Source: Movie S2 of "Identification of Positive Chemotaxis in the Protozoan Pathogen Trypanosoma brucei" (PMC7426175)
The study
The authors grow procyclic-form (tsetse midgut stage) T. brucei on semisolid agarose, where the parasites move collectively in groups that form radial projections (social motility), and examine how these groups behave when other organisms or test samples are on the same plate.

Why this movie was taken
It is the plate with a neighbouring E. coli colony; companion movies show T. brucei alone. T. brucei (strain 29-13) and E. coli (DH5α with an ampicillin resistance plasmid) were spotted at separate positions on a 0.4% agarose plate without antibiotics. The paper's text does not say which spot is on which side in this movie. There is one panel: the whole dish (100 mm type), inverted on a ring stand over a light box and photographed from the bottom side, so curvature is mirrored relative to a view from above. No fluorescent marker; colour has no reporter meaning. One still every 30 min for 185 h, starting 24 h after plating; playback 10 frames/s. No printed clock or scale bar.

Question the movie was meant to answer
How do the parasite groups and the bacterial colony each spread over time when they share a plate, and does the position of one affect the other?

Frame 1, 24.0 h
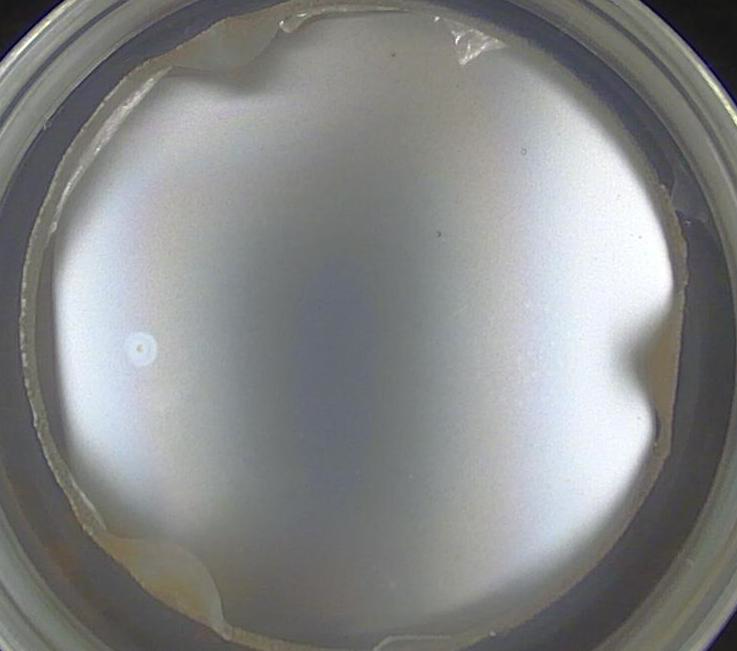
Two very different microbes share a moist, semisolid surface. Procyclic *T. brucei*, the tsetse midgut stage, swims with a single flagellum attached along the cell body. On agarose the parasites crowd into groups within a thin fluid film, and in other work these groups advance as radial projections that sense neighbouring cells, with flagellar cAMP signalling implicated. *E. coli* divides much faster, so its colony should spread largely by growth, perhaps with some motility on gel this soft. It also consumes nutrients and releases metabolites such as acids, which can diffuse through the agarose and form gradients. The experiment asks whether parasite groups move toward, avoid or ignore the bacteria, and whether bacterial spread changes in turn.

At 24 h, collective migration is not yet evident. One compact, round community, a few millimetres across, sits well inside one edge of the gel, with a small central spot, a pale surrounding zone and a smooth margin without projections. Its symmetry fits early local growth but does not identify it as parasite or bacterium. No second community can be made out against the uneven lighting; it may be too sparse or low in contrast. Later spreading patterns should help identify the two, and no interaction can be inferred yet.

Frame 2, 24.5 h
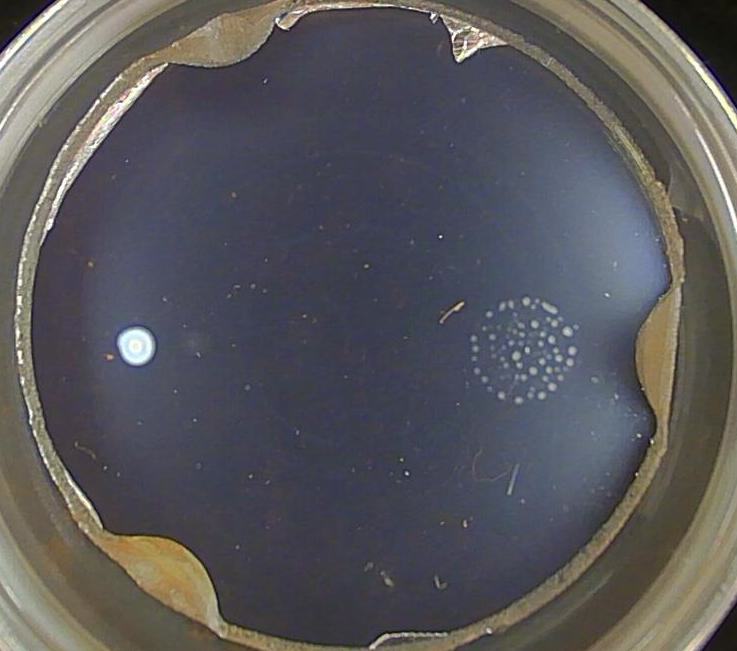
Both communities can now be seen, but mainly because the lighting changed. The second one, across the plate from the compact colony, was probably already there at 24.0 h and hidden by glare, since this many millimetre-scale foci are unlikely to arise in 30 min.

It consists of dozens of separate rounded foci within a circular footprint about 1 cm or more across, probably the area of the original drop. Several foci line its rim, and none extends beyond it as a projection. This fits procyclic *T. brucei* gathering into groups before they migrate outward, perhaps as swimming cells collide and are held together in the thin fluid film. The dense, smooth-edged colony opposite is then probably *E. coli*, packed by rapid division. Separate bacterial colonies from a sparse inoculum could also look like the foci, so the identities remain provisional.

The foci show no clear bias toward the other colony, so neither attraction nor avoidance is evident. The compact colony's slightly larger appearance cannot be read as growth across this lighting change.

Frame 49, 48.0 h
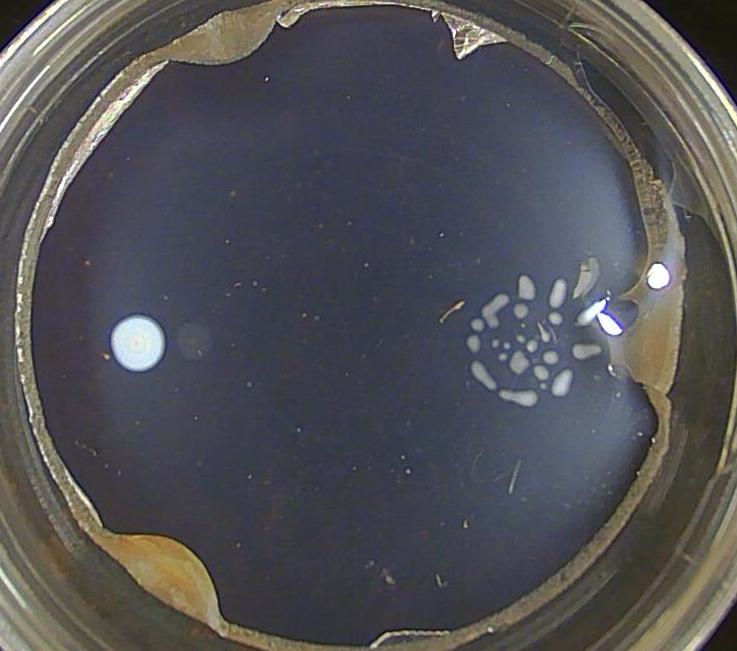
The parasites are shifting from gathering to migrating. Between 24.5 and 48 h their many small groups, nearly 60 at first, become about 25 larger ones, probably as motile cells in neighbouring groups meet and their fluid films join. Fixed bacterial colonies would enlarge without this rearrangement, which supports *T. brucei* here and *E. coli* opposite.

From about 40–42 h, rim groups lengthen radially and pass the original drop edge, mainly on the side away from the bacteria and along one flank. Groups facing the bacteria have barely advanced and instead stretch along the rim, as if neighbours fused sideways. This is an early hint of avoidance, perhaps of a diffusible bacterial product or acid gradient, but a wet, disturbed gel margin beside the far-side groups could also bias movement.

The *E. coli* colony widens steadily by roughly half and stays round and smooth, consistent with growth at its margin and no visible response to the parasites.

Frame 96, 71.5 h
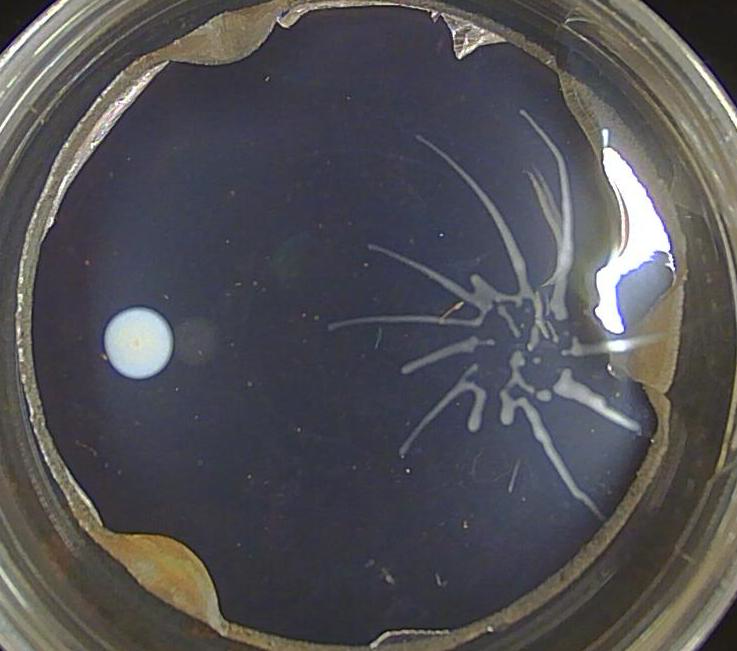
The parasite groups have become full radial projections, driven mainly by collective swimming, since the tips advance too fast for growth alone. Groups on the flanks and far side lead. Those facing *E. coli* start at about 56–60 h, then the longest advances at roughly 1 mm/h, as fast as a flank projection, with no clear slowing by 71.5 h. This weakens my earlier hint of avoidance: the bacteria-facing groups were late, not stopped, and their tips are still well short of the colony.

Most projections arc the same way around the inoculum, which is clockwise from above once the underside view is corrected. Those arcing toward the colony's side therefore need not be attracted. The shared handedness probably reflects the chiral, rotating swimming of the cells, and the gaps between arms fit mutual avoidance. Interior groups join the rim groups into branched trunks, probably feeding cells outward.

*E. coli* widens by about a quarter to a third and stays round, consistent with growth unaffected by the parasites so far.

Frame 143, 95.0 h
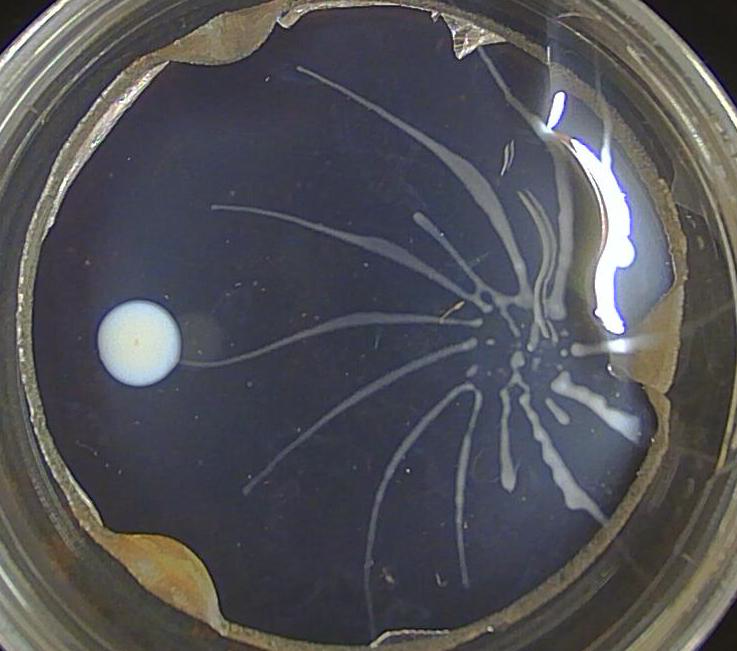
One parasite projection reaches the *E. coli* colony by about 90 h, and its path suggests short-range attraction. Until about 87 h its tip curves with the shared handedness, on a course that would skirt the colony. Over the last 6 mm or so it bends the opposite way, into the bacterial edge, and doubles its pace from about 1 to 2 mm/h, while the arms on either side hold a fairly steady pace and show no clear turn. This contradicts my early hint of avoidance.

The tip cells probably sense a bacterial product or a local pH or nutrient gradient in the agarose and bias their swimming; in other work, procyclic trypanosomes are attracted to alkali (PMC8807625). A local difference in the surface film could also steer one arm. *E. coli* widens by about a fifth and stays round, without a dent at the contact.

Elsewhere, projections keep advancing, and late rim groups become long arms that fan out into the open gaps. Older arms thicken behind their tips, probably as cells multiply or accumulate there.

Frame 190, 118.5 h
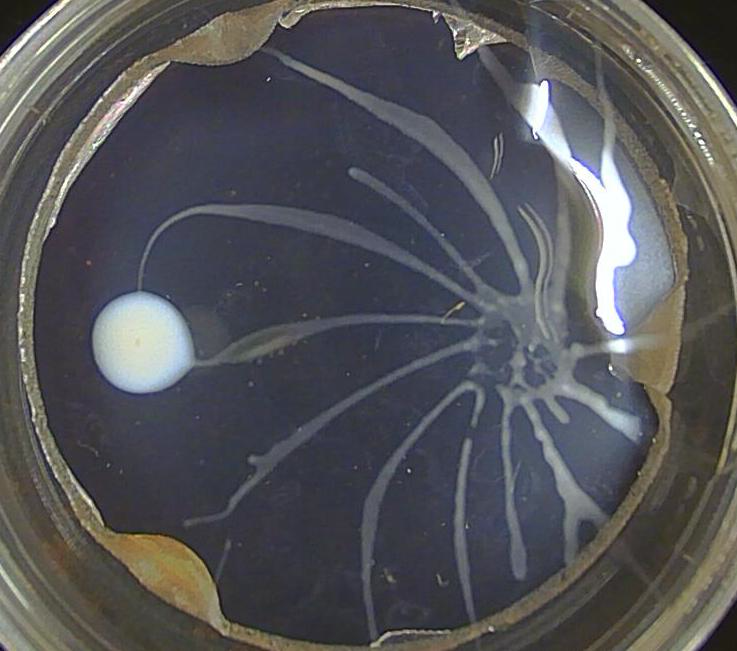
A second parasite arm now turns into the *E. coli* colony, which strengthens the case for short-range attraction. It starts on a course past the colony, then from about 100 h hooks roughly 90° and joins the edge by 109 h, speeding from just under 1 mm/h to about 2.5 mm/h. This turn follows the arms' shared handedness, but far more tightly, whereas the first arm bent against it. Chirality alone therefore cannot explain both; a diffusible bacterial cue, perhaps acting over about a centimetre, could.

*E. coli* widens by about a fifth, but from about 107 h bulges into a point where the first arm joins, so bacteria are probably spreading into the parasites' fluid film. From about 115 h a dense patch also forms inside that arm's swollen stretch, some 6–10 mm from the colony, while the narrow neck between them stays translucent. Bacteria carried ahead and then multiplying could do this, as could crowded or dying parasites.

The nearest arm on the other side curves away to the gel margin, then sprouts from its colony-facing side after 110.5 h, though the longer sprout heads for the margin. Elsewhere, arms reach the margin and widen, and foci merge into a network.

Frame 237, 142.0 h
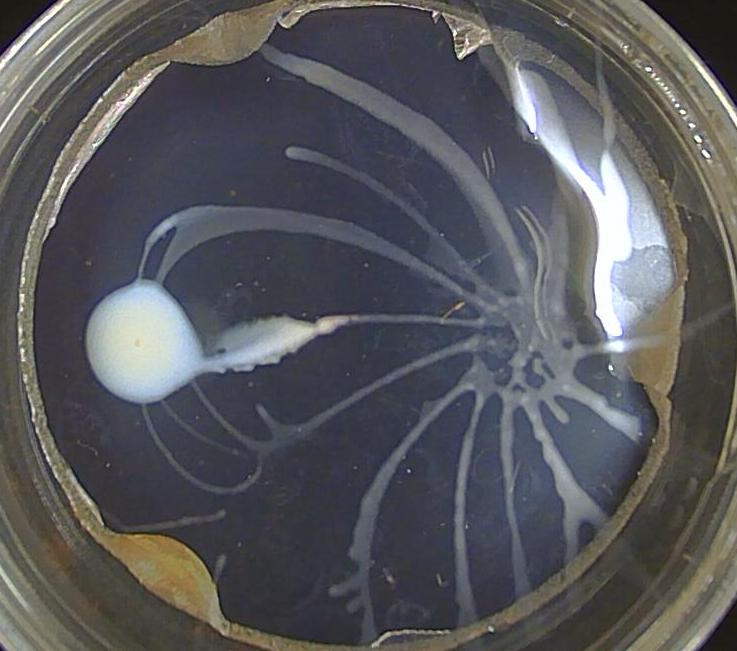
Parasite recruitment to *E. coli* becomes general. On the arm that had bypassed the colony, the shorter sprout lengthens and bends into it by 126.5 h, covering the last centimetre or so at about 2.5 mm/h, as fast as the second arm's final approach; the longer sprout runs on to the gel margin. Two more strands from this arm join by 136 h, one doubling back from near the margin as its old link to the marginal tail disappears. The second arm also buds a branch that joins by 132 h. These converging turns strongly favour a diffusible attractant, probably sensed by parasites along the arms as well as at their tips.

The bacteria gain territory too. The colony widens by about 12–15% and draws out to a point along the first arm, whose swollen stretch becomes opaque and ragged. This density grows from its isolated patch, back toward the colony as the neck whitens, and forward through opaque knots toward the parasite inoculum. *E. coli* is probably invading the parasites' fluid film and multiplying there, though accumulating or dying parasites could contribute. By 142 h the second arm starts whitening near its fork.

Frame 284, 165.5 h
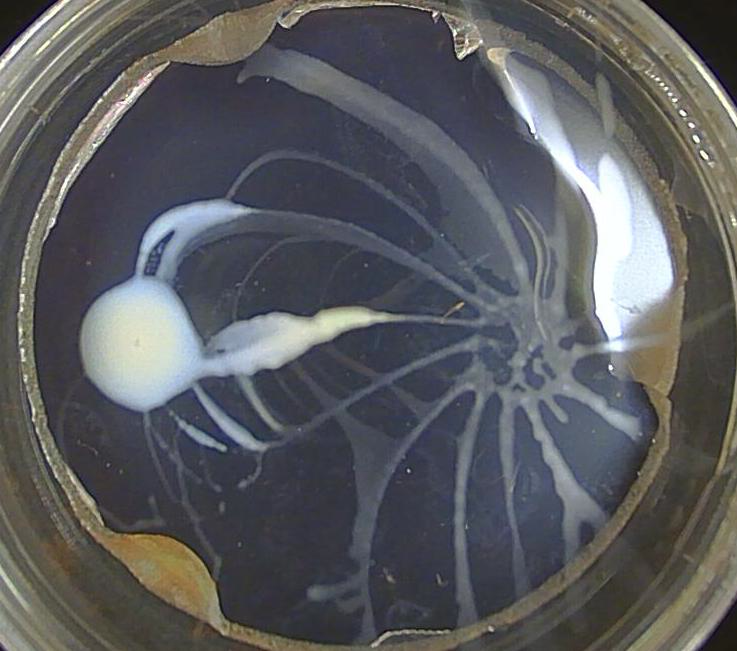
The colonised arms now attract parasites too, probably because the bacteria inside them release the same diffusible cue. By 146 h a bud on the bypassing arm reaches the first arm's opaque stretch rather than the round colony, and several fine strands follow, some from the second arm's inner side. The next arm barely advances until 150 h, then hooks by 157.5 h into the second arm at the edge of its newly whitened part, at roughly 2–3 mm/h. Even the cut-off marginal tail sends a strand back, which reaches the round colony by 158.5 h. Farther off, another arm spreads a broad web that fuses with the bypassing arm by 161.5 h, so mutual avoidance is apparently overridden, though thinner surface fluid barriers could also allow this.

*E. coli* probably gains routes through these bridges. Dense whitening advances about 0.3 mm/h toward the inoculum along the first arm, and fills connecting strands, sometimes as segments apparently separate from the colony, so parasite swimming or fluid flow may carry bacteria ahead. The round colony itself widens only about 5–9%.

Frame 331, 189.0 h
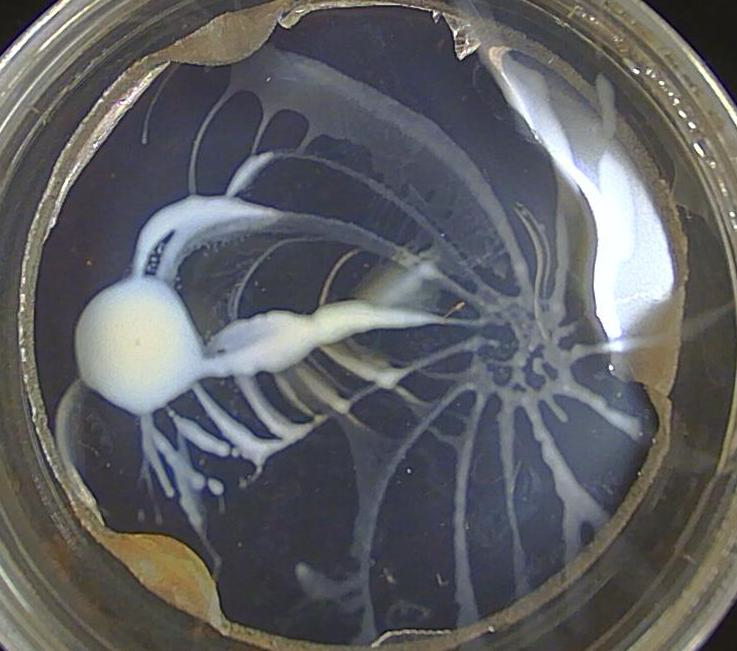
Attraction and bacterial spread now reinforce each other, drawing in more distant parasite arms. The broad arm beyond the hooked one sends a strand from near its margin tip; it starts below 1 mm/h, then speeds up to more than 4 mm/h in its last hour and reaches the colonised second arm by 177 h, as if the cue steepens nearby. From about 181–185 h this arm also bulges along its colony-facing flank, and by 189 h its lobes reach the hooked arm, which has whitened from its junction. Far-side arms barely change, consistent with a local cue, though many are already at the margin.

*E. coli* probably uses each new bridge in return. Strands linking the first and bypassing arms grow denser, with opaque knots at their far ends by 177 h while their middles are still translucent. This supports bacteria being carried ahead, then multiplying. A hazy band carries whitening to the second arm near the inoculum, and the first arm's front advances about 0.25 mm/h. On the colony's outer side, a faint strand to the gel margin broadens from about 172 h into a pale crescent. The round colony widens only about 3–4%, so most new bacterial territory probably follows parasite paths.

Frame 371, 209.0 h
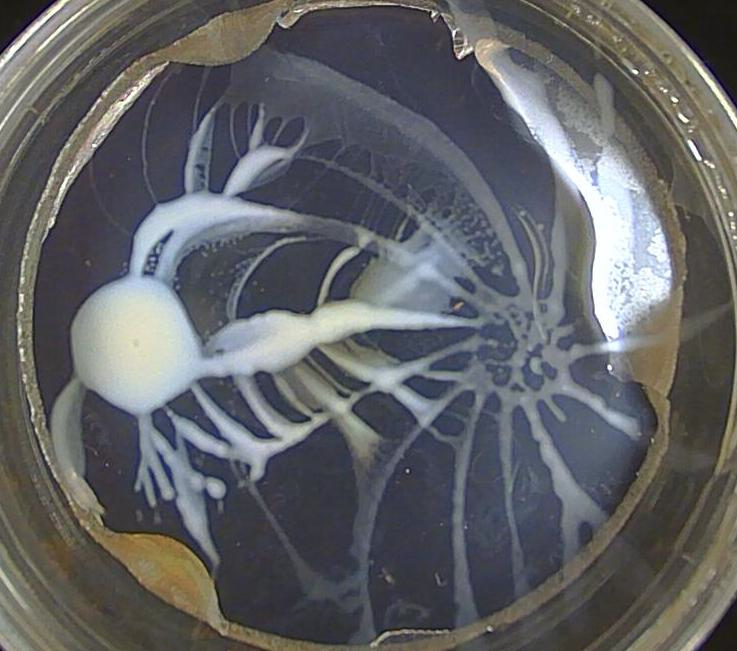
Bacterial expansion through parasite territory keeps extending the reach of attraction. A side branch near the margin end of the web-forming arm points a compact head at the whitened end of the bypassing arm. After 192.5 h the head draws out into a thin strand, which speeds up from about 1.5 mm/h to 4–6 mm/h and reaches that end by about 196 h. The branch started about 1.2 cm from this end but nearly 3 cm from the round colony, so the nearer colonised arm is probably its cue source. A strand arcing in from the margin beside the broad arm's tip also reaches the second arm by 192.5 h, and the broad arm sends many fine strands and a lacy fringe toward the colonised arms, while far-side arms barely change.

*E. coli* whitening climbs one of the broad arm's earlier strands, enters the web, thickens the crescent between the colony and the margin, and advances about 0.2 mm/h along the first arm to the inoculum's edge. The round colony widens only about 1%.

By the end, parasites have converged on the bacteria, whose own spread largely follows parasite paths. Neither the attractant nor how bacteria travel (growth, swimming or carriage) is shown here.

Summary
Procyclic *T. brucei* spreads by collective swimming in a thin surface fluid film, while the round *E. coli* colony (identities inferred from behaviour) widens mainly by growth. Parasite foci seen at 24.5 h coalesce into fewer groups by 48 h, then extend as spaced radial arms at roughly 1 mm/h, most arcing the same way. One arm bends into the colony by 90 h and a second hooks into it by 109 h, speeding up to 2–2.5 mm/h. From about 120 h, sprouts from neighbouring arms follow, and late strands exceed 4 mm/h just before contact. These turns suggest a diffusible bacterial attractant.

Contact then opens new ground to the bacteria. Dense whitening, probably *E. coli* multiplying in the parasites' film, appears inside the first arm from about 115 h and moves along it at 0.2–0.3 mm/h to the inoculum's edge by 209 h. From 146 h, whitened arms draw in more distant parasites, whose strands whiten in turn. Attraction and bacterial spread thus probably reinforce each other, while far-side arms, many already at the margin, change little.

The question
The movie answers this largely. It clearly shows how each spreads: parasites as arms (71.5–118.5 h), bacteria first as a round colony (48 h), then along parasite paths (142–209 h). Bacterial position very probably redirects parasites: arms leave their courses and converge on the colony (90, 109, 126.5 and 136 h), then on whitened arms (146–196 h). The early lag of bacteria-facing groups was not lasting avoidance. Companion movies support this: on two plates of *T. brucei* alone, arms run on to the margin and largely stay separate, while on a second plate with *E. coli* two arms join the colony and whiten. Parasite position also shapes bacterial spread, since the colony points along the first arm (107–118.5 h) and whitening follows arms and bridges (165.5, 209 h). The movies cannot identify the cue, exclude film effects, or say whether parasites speed total bacterial growth.

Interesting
1. *E. coli* may hitchhike. The first arm whitens 6–10 mm from the colony while its neck is still translucent (115–118.5 h), and later strand ends become opaque before their middles (by 177 h). A companion plate also shows an arm whitening first in a separate segment. Parasite swimming or film flow could carry bacteria ahead. Moderately sure, because dying or crowded parasites could also whiten. Test with fluorescent *E. coli*, non-motile bacteria and motility-defective parasites.

2. Attraction may override the arms' mutual avoidance. Arms stay apart until about 118.5 h, then flanks sprout strands that fuse with neighbouring arms. Cells along an arm may respond to the cue as well as those at its tip. Fairly sure of the behaviour, less of the cause; parasite-only plates make ageing alone less likely, but a wetter film might permit fusion. In other work, procyclic forms move toward alkali through cAMP signalling (PMC8807625), so pH is a candidate cue. Test with filtered bacterial medium, pH indicators and buffered plates, and parasites defective in cAMP signalling.

3. Most arms curve clockwise as seen from above. Both parasite-only companion plates curve the same way, so bacteria are not needed, although arms are straighter on the other *E. coli* plate. Chiral flagellar swimming against the surface could bias a whole group. Sure of the pattern, unsure of the cause. Test on rotated plates, with single-cell tracking and mutants of altered swimming.

